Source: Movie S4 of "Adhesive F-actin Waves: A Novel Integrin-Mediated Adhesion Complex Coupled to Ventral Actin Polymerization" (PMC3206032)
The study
The authors film cultured mammalian cells, mainly U2OS human osteosarcoma cells on fibronectin-coated coverslips, to ask whether ventral F-actin waves (transient, moving actin structures on the substrate-facing surface, away from the cell edge) are associated with integrin-based attachment to the extracellular matrix.

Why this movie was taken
It pairs fluorescence with a label-free view of cell-substrate contact, with no drug treatment described. Four panels show regions of two U2OS cells. Top: a cell expressing αV integrin-mCherry (a fibronectin receptor subunit). Bottom: a cell expressing F-tractin-GFP (labels F-actin), without exogenous integrin. Left: interference reflection microscopy (IRM), where dark areas mean the membrane is very close (about 10–30 nm) to the coverslip. Right: TIRF in grey, where brighter means more labelled protein near the coverslip (evanescent field about 150 nm). Frames are 20 s apart, from 00:00 to 13:40 (min:sec). Scale bars 10 µm; top and bottom magnifications differ.

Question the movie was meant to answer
Does the closeness of the membrane to the substrate change over time, and how, if at all, do any changes relate in place and timing to the integrin or F-actin signal?

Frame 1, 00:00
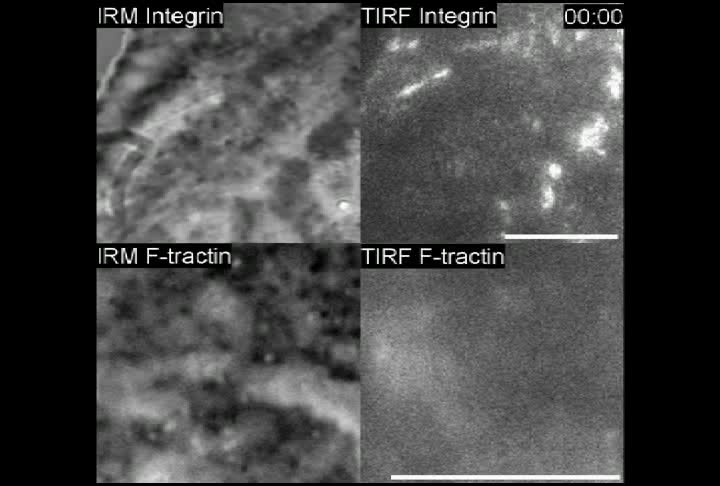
The ventral membrane of a spread U2OS cell lies over fibronectin at varying heights. αV integrins, paired with β subunits, bind the matrix outside and couple through adaptors such as talin to F-actin inside, so they can hold the membrane down where they cluster. Actin polymerising away from the edge can also form travelling ventral waves. The movie asks whether membrane closeness changes with such a wave, and whether integrin or actin accumulates in the same place and at the same time. Because the two labels are in different cells, each can be compared only with its own IRM view.

At the start, the integrin-expressing cell already has αV gathered in an elongated adhesion just inside its edge and in irregular clusters deeper under the cell. Several of these match dark, close-contact areas in IRM, as expected if clustered integrins anchor the membrane. Fainter integrin lies between them.

The F-tractin cell shows only a diffuse haze of F-actin, slightly stronger on one side, with no distinct wave front. Its membrane is nonetheless uneven, with close patches beside a more raised band, so close contact here does not require dense local F-actin. One frame cannot show which contacts are stable and which are transient.

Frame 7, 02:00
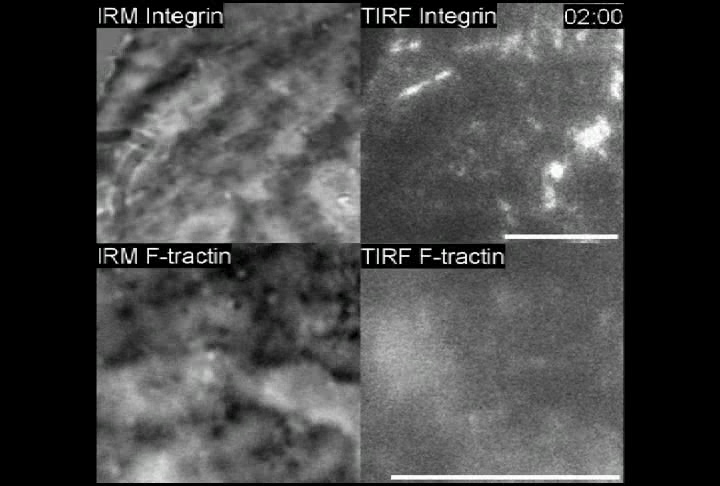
Beneath the integrin-expressing cell, a new close contact is forming where αV integrin has only begun to gather. Faint, irregular puncta build up from about 01:00 between the edge adhesion and the deeper clusters, and between 01:40 and 02:00 the membrane under the upper puncta descends abruptly, while the membrane just below this site keeps its height. αV there is still far weaker than in the deep clusters, so a large build-up of this integrin is not needed to bring the membrane down. Unlabelled integrins, other adhesion proteins or local actin growth could do it, with αV then captured by fibronectin and talin. The edge adhesion, the deep clusters and the close contact under them hold their places.

In the F-tractin cell, the close-contact area interrupting the raised band has shrunk as the membrane there lifted, mostly after 01:00, making the band more continuous. F-actin remains a diffuse haze with a few faint spots and no wave front, so this small height change happens without an obvious local change in F-actin.

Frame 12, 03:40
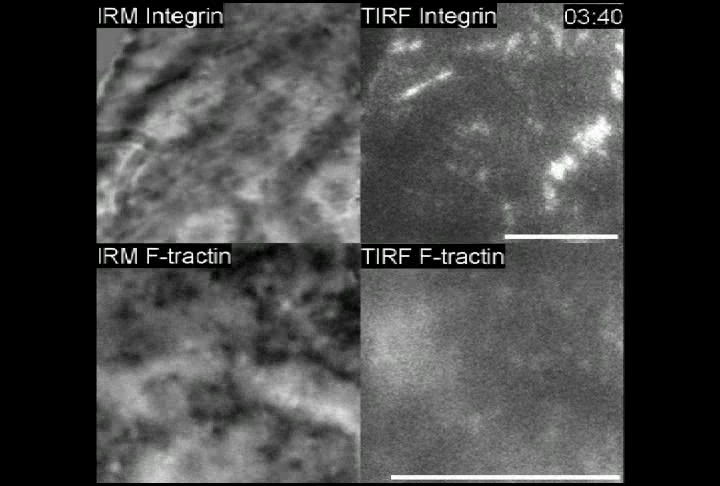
F-actin is beginning to assemble in the F-tractin cell, at the side of the view away from the haze. A small focus brightens there at 02:40, and by 03:20–03:40 weak F-actin patches occupy the upper corner on that side. The membrane at that side lies at its highest near 02:40 and has descended by 03:40, so contact and actin change at about the same place and time. The signal is faint and its travel cannot be judged yet. In the middle of the raised band, by contrast, a close patch widens by 02:40 and then persists without added F-actin, so small height changes also occur without detectable actin assembly.

Beneath the integrin-expressing cell, αV in the upper newer group rises by 02:20 and then levels off, while the membrane below sinks further until about 03:00 and stays close. Contact is therefore well established over a modest amount of αV. The lower deep cluster lengthens toward its larger neighbour, and close contact becomes more continuous along the two, as expected if newly captured integrins help hold the membrane down. The edge adhesion stays in place.

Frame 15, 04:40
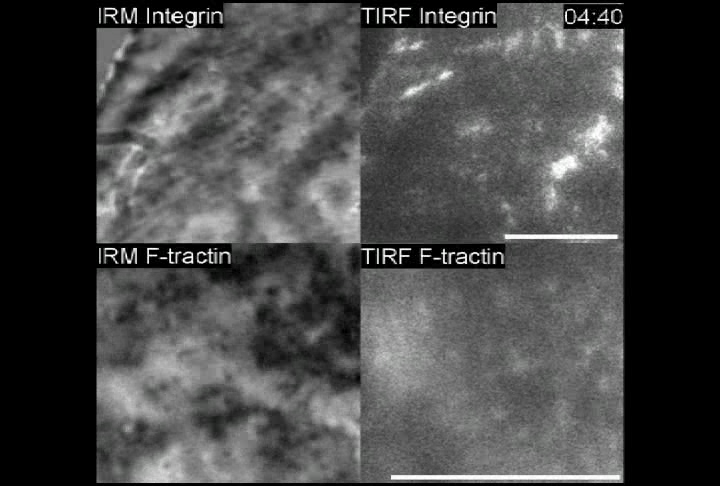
A ventral F-actin wave is now entering the view of the F-tractin cell from the side away from the haze. By 04:00–04:20 weak F-actin patches fill the upper part of that side, and by 04:40 they form a loose network whose front has moved about 2 µm inward and reached the near half of the raised band. The spots change from frame to frame, but the area they occupy advances steadily, as expected if filaments assemble ahead and are lost behind. The membrane descends within the same area: close contact becomes denser beside the band, and the near half of the band starts to lower at 04:20–04:40 as F-actin arrives. Branched actin growth may be pressing the membrane down or promoting adhesion; at 20 s intervals neither leads clearly. Ahead of the wave, the membrane lifts slightly.

Beneath the integrin-expressing cell, αV is being redistributed. The upper deep cluster loses signal and becomes patchier while its lower neighbour stays dense, yet close contact persists under both. The upper newer group gains αV again over membrane that was already close, which fits integrins joining an existing contact.

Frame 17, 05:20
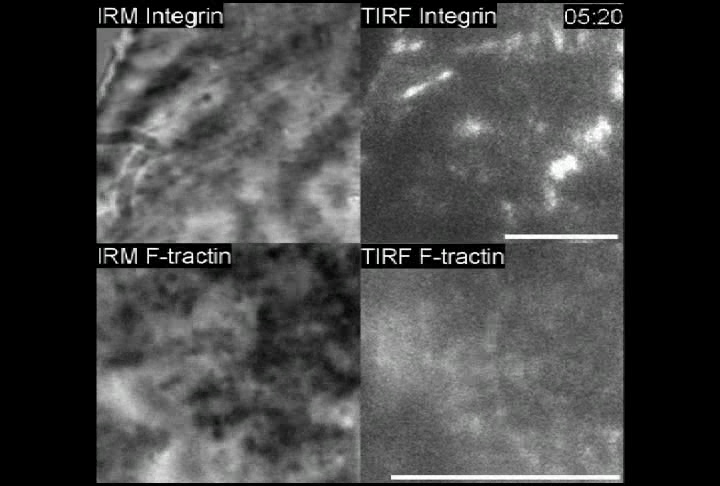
The F-actin wave in the F-tractin cell sweeps on toward the hazier side, and close contact advances with it. By 05:00 F-actin patches cover the near half of the former raised band, which has come down to close contact; by 05:20 the front has passed the middle of the view, and close contact joins the area behind it to the central patch. F-actin is already fading at the side where the wave entered, while the membrane there remains close. The wave is therefore a band of transient assembly a few micrometres wide, and contact outlasts it, perhaps because adhesions formed during its passage keep holding. This also shows that a close membrane alone does not make the F-tractin signal bright. The front is still a loose network of patches rather than a continuous line.

Beneath the integrin-expressing cell, αV condenses within the upper newer group: the diffuse patch at 04:40 becomes a compact, brighter cluster by 05:20 over membrane that changes little. More receptors are probably being held by fibronectin and talin in a maturing contact. The lower deep cluster remains dense, and the edge adhesion does not move.

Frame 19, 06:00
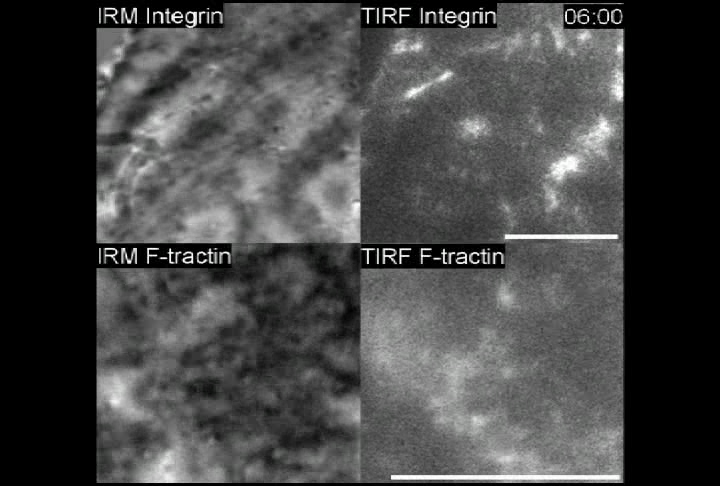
The F-actin wave in the F-tractin cell strengthens as it crosses the middle of the ventral surface. Separate patches along its leading side brighten by 05:40, and by 06:00 several form a broken arc that bows toward the hazier side. Close contact spreads with the arc: the raised membrane above the central patch descends, mostly between 05:40 and 06:00, and the arc lies along the border where the enlarged contact meets higher membrane. Denser branched growth at the front may press the membrane down or help adhesions form. Behind the arc, F-actin has nearly gone from the former raised band, yet the membrane there is still close about a minute after actin peaked. So contact appears with the wave but is released later.

In the integrin-expressing cell, the dense lower deep cluster softens slightly, probably through receptor exchange, while αV in the newer cluster keeps rising over its established close contact.

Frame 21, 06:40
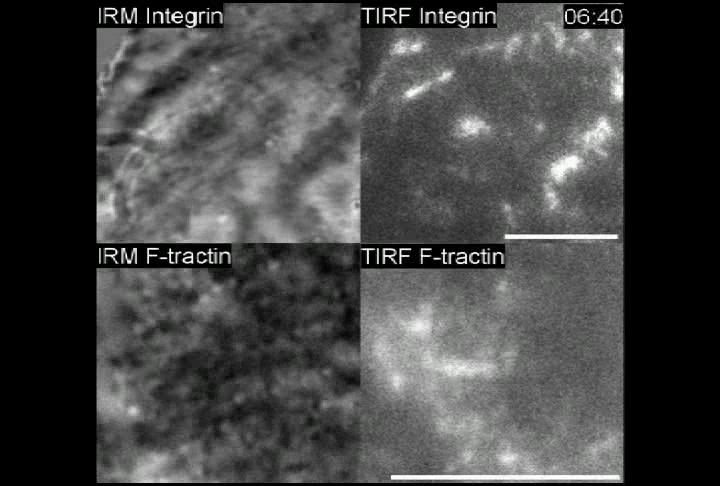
The F-tractin cell's actin wave is now growing brighter as it travels. F-actin reorganises from the broken arc into a short bar across the middle by 06:20. By 06:40 the bar has sharpened, and bright patches have appeared farther toward the hazier side while the upper rear end of the arc has faded. This is probably assembly at new sites with disassembly behind, rather than filaments sliding: actin waves in Dictyostelium advance in this way, by treadmilling (PMC2851664). The front is still broken.

The membrane descends in the same direction: close contact fills in beneath the bar, and the raised patch on the hazier side starts to lower as F-actin reaches it. Actin therefore sits within and along the advancing border of the contact, while membrane behind stays close with little F-actin. Adhesions formed during the wave's passage could hold it there, but integrin is unlabelled in this cell.

In the integrin-expressing cell, αV brightens further in the newer cluster, still over close contact whose darkness hardly changes, so receptors continue to load a contact that already exists. The deep clusters remain joined.

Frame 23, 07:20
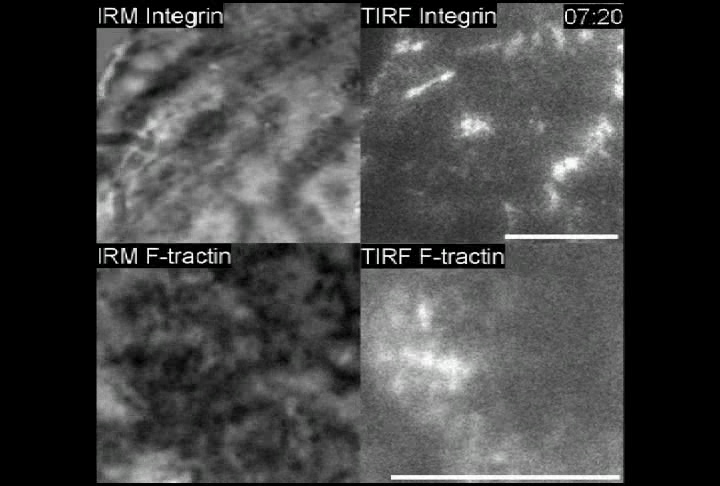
The F-actin wave in the F-tractin cell moves farther toward the hazier side, and close contact shifts with it. The bar shortens into a compact patch by 07:00, then brightens and extends forward by 07:20, while its former rear end and the outlying patches fade. The bulk of the wave has travelled at about 2 µm per minute, consistent with new assembly at the front and disassembly at the back.

The membrane beneath the renewed bar is now in especially close contact, and the raised area ahead of it has largely descended. Far behind, a stretch of the original raised band begins to lift, most clearly by 07:20. F-actin had faded from that stretch by about 06:00, so actin loss precedes release there by a minute or more. Adhesions that disengage slowly after losing actin support would explain the delay.

In the integrin-expressing cell, αV in the lower deep cluster dims slightly while the strip of close contact persists. The newer cluster reaches its brightest signal so far, and the close patch beneath it stays distinct.

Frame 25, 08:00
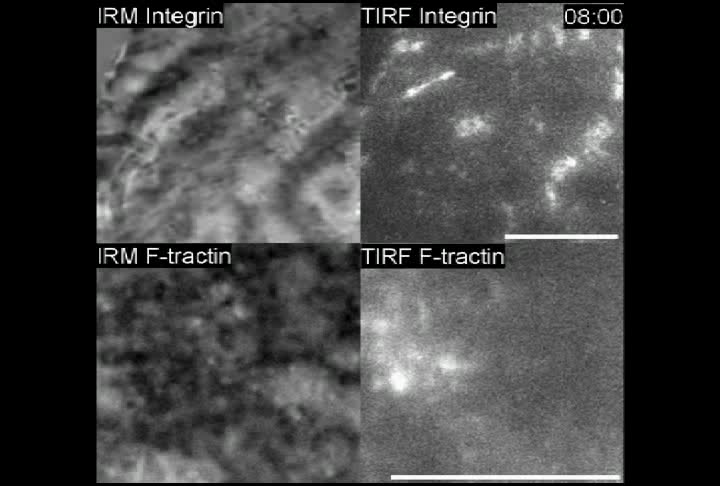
The F-actin wave in the F-tractin cell reaches the border of the view on its hazier side, while its rear is dismantled. The bar loses its middle by 07:40 as patches brighten ahead of it, and by 08:00 the densest F-actin is a compact focus near the border, with one remnant at the bar's old rear end. The area covered by F-actin within the view shrinks, partly because the back disassembles and partly, perhaps, because the front is passing out of sight.

Close contact continues to follow. The last raised patch near that border descends, mostly by 07:40, and the new focus sits over close membrane. Behind the wave, the lifted area widens, and small raised patches appear above the remnant. This strengthens the case that contact is temporary and released after actin leaves, probably as adhesions disengage.

In the integrin-expressing cell, αV in the newer cluster dims and loosens by 08:00, and the close patch beneath it becomes slightly less distinct, consistent with the contact starting to weaken. The dimming lower deep cluster now runs into a short tail below it, while the edge adhesion stays fixed.

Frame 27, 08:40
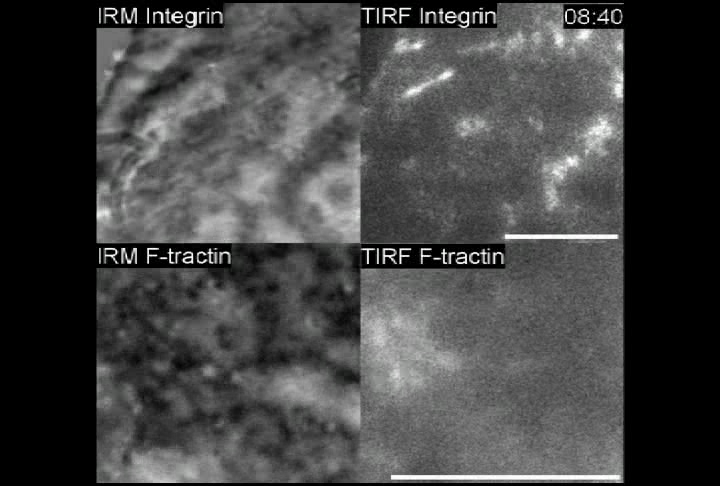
The F-actin wave in the F-tractin cell now occupies only the border region on the hazier side and is losing its front there. By 08:20 the compact focus is replaced by a thin, curved line of F-actin, while the remnant of the old bar fades. By 08:40 the line has broken down into a broad, weaker haze, so disassembly probably outpaces new assembly within the view. Part of the front may simply have moved beyond the border, and actin rising out of the evanescent field could also dim the signal.

Close contact outlasts this loss: the membrane beneath the line was close at 08:20 and remains close at 08:40. Farther behind, the raised area rises a little more and extends toward the middle, rebuilding part of the original band. Release trailing actin loss fits adhesions that take time to disengage.

In the integrin-expressing cell, αV in the newer cluster thins further, yet a close patch persists beneath it, so contact may also outlast peak integrin there. The lower deep cluster has thinned until it and its tail form one uneven strand, while the edge adhesion holds.

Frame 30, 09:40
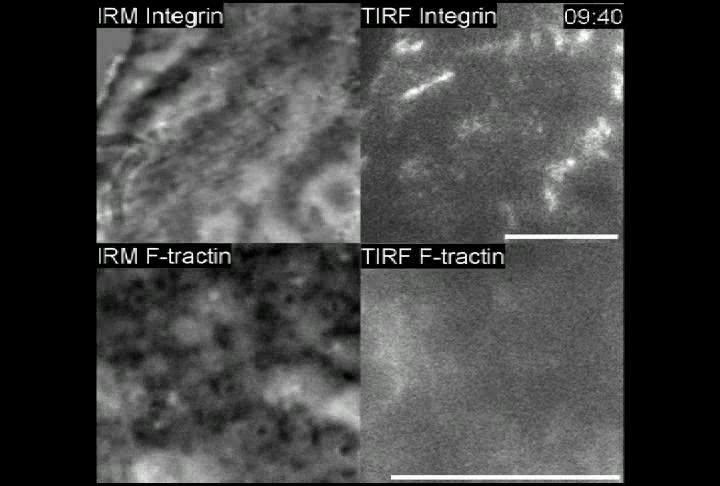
The F-actin wave has left most of the F-tractin cell's visible membrane, which is now losing close contact. F-actin contracts to a small focus near the hazier border by 09:00, which disperses by 09:20; a faint streak remains at the border at 09:40. The wave may be dying as disassembly outpaces new nucleation, or continuing beyond the view. Release follows: raised patches above the middle enlarge by 09:20, and the membrane near that border, largely close at 08:40, lifts steadily to 09:40. The release is patchy, with many small close spots remaining, so some anchors probably outlive the actin network.

In the integrin-expressing cell, αV in the newer cluster disperses into faint puncta, mostly by 09:00, and the close patch beneath it fades more gradually, supporting the suggestion that contact outlasts peak integrin. Meanwhile a second contact forms nearer the cell edge: the membrane there descends mostly by 09:00–09:20, while αV has only begun to gather as faint puncta. As at the first site, contact precedes most of the integrin. The edge adhesion and deep clusters persist, so the loss at the first site is local rather than general bleaching.

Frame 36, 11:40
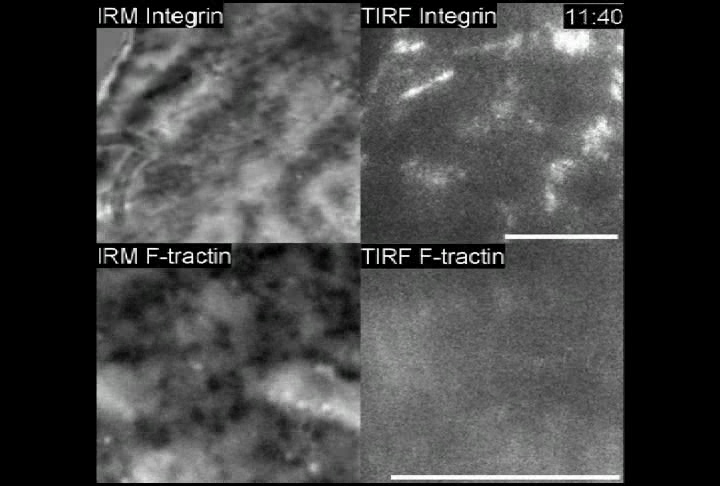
The integrin-expressing cell is now loading αV into new contacts in parallel, while the F-tractin cell relaxes without another wave. At the edgeward lower site, αV spreads from faint puncta into a broader, brighter patch, mainly after 10:20, over membrane that had already come close. A second new patch assembles about 4 µm from the fading upper group: the membrane there has descended by 10:20, while αV rises mostly from 10:40. Contact before integrin accumulation has now been seen at three sites, so αV probably joins contacts that another process starts. A much larger αV cluster near the upper edge of the view grows steadily from about 10:20, over membrane that was already close. The edge adhesion holds, while the deep clusters separate and the membrane between them lifts.

In the F-tractin cell, residual F-actin on the hazier side fades. The membrane rises again at both ends of the original band, which approach their starting heights by 11:40. Above the central contact, which was also close at the start, the bridge between the ends is only slightly lifted. Recovery is therefore slower than actin loss, perhaps because some adhesions remain engaged.

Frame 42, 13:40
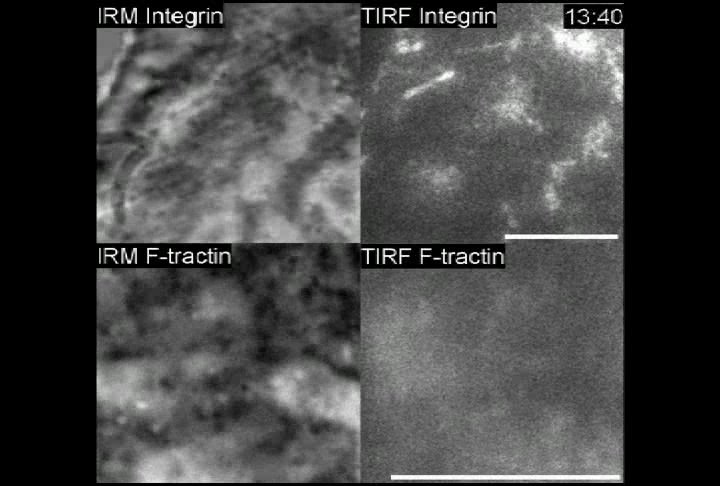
Both cells keep remodelling their contacts to the end of the movie. In the integrin-expressing cell, αV now favours the upper newer patch: this broadens and brightens throughout, while the lower patch is brightest near 12:00, stays dense until about 13:00, then shrinks and dims by 13:40. Close contact widens under the upper patch and lingers under the lower. Local capture and release of receptors probably drive these changes; nothing shows receptors passing from one patch to the other. The upper deep cluster also thins, whereas the edge adhesion holds its place.

In the F-tractin cell, F-actin remains a weak haze, slightly stronger on one side, with no second wave. The membrane keeps rising on the hazier side, and a raised patch between the band's ends forms around 12:40, strengthens until 13:20, then softens. Both ends of the band are now as high as at the start or higher, and the central contact is close again, as it was at 00:00; only the bridge above it has not fully recovered. So the height pattern largely returns within about five minutes of the wave's passing. Separate cells link contact with both signals, but cannot show that integrins travelled with this actin wave.

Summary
Two U2OS cells remodel their ventral contacts with fibronectin. In the F-tractin cell, a ventral F-actin wave enters from one side at about 03:40–04:00, crosses the view toward the hazier side at about 2 µm per minute, and reaches the border there by 08:00. It starts as loose patches, brightens into a broken arc at 06:00 and a bar by 06:40, and has mostly gone by 09:20. This suggests assembly in front with disassembly behind. Close contact sweeps across with it; the membrane lifts again later, and the original height pattern largely returns by 13:40.

In the αV cell, αV integrins gather at three inner sites. The first builds slowly from about 01:00, condenses by 05:20, is brightest at 07:20 and mostly disperses by 09:00. An edgeward site fills mainly after 10:20, and a third, about 4 µm from the first, fills from 10:40 to the end. Where integrins cluster, they probably anchor the membrane by binding matrix outside and, through talin, actin inside. The edge adhesion stays in place throughout.

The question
Closeness clearly changes, and in the F-tractin cell it follows the wave in place and time. Membrane descends as F-actin arrives, typically within one 20 s frame, is closest about 40 s after F-actin peaks, and lifts about 2 minutes after F-actin fades, though this delay varies from place to place. Close membrane without F-actin behind the wave shows that closeness alone does not produce the F-tractin signal. Some small height changes before the wave have no actin counterpart, so the match is strong but not exclusive.

For αV, the order differs. At all three inner sites the membrane comes close about 1–3 minutes before most αV accumulates; at the first, contact also fades more slowly than αV. αV therefore seems to join and perhaps stabilise contacts that something else starts. A wave of actin is a good candidate, but actin is unlabelled there. In the study's two-label TIRF movie of another cell (Movie S1), F-actin and αV tend to alternate at a site rather than peak together. Separate cells, without perturbation, cannot prove integrin–actin order or causation.

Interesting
1. The F-tractin cell regains much of its original height pattern after the wave, including both raised ends and the close patch between them. Stable adhesions, stress fibres or matrix pattern may preserve a template. Resemblance is fairly certain, cause unknown. Image paxillin, labelled fibronectin and IRM through repeated waves.

2. Contact starts with F-actin yet outlasts it by about 2 minutes, and precedes most αV by minutes. Actin growth might press the membrane down, and late-arriving integrin might then hold it. The orders are clear within each cell; joining them into one sequence is a guess. Image Arp2/3, αV and IRM together in one cell at 1–2 s intervals, then block integrin binding acutely: descent should survive but the delay before lifting should shorten.

3. The αV edge adhesion stays fixed while inner clusters form and disperse within minutes, and a large cluster grows near the upper edge of the view over already close membrane. Tension or adaptor composition may set different lifetimes. The contrast is clear; the mechanism is a guess. Compare αV FRAP and zyxin at both sites, with and without myosin inhibition.

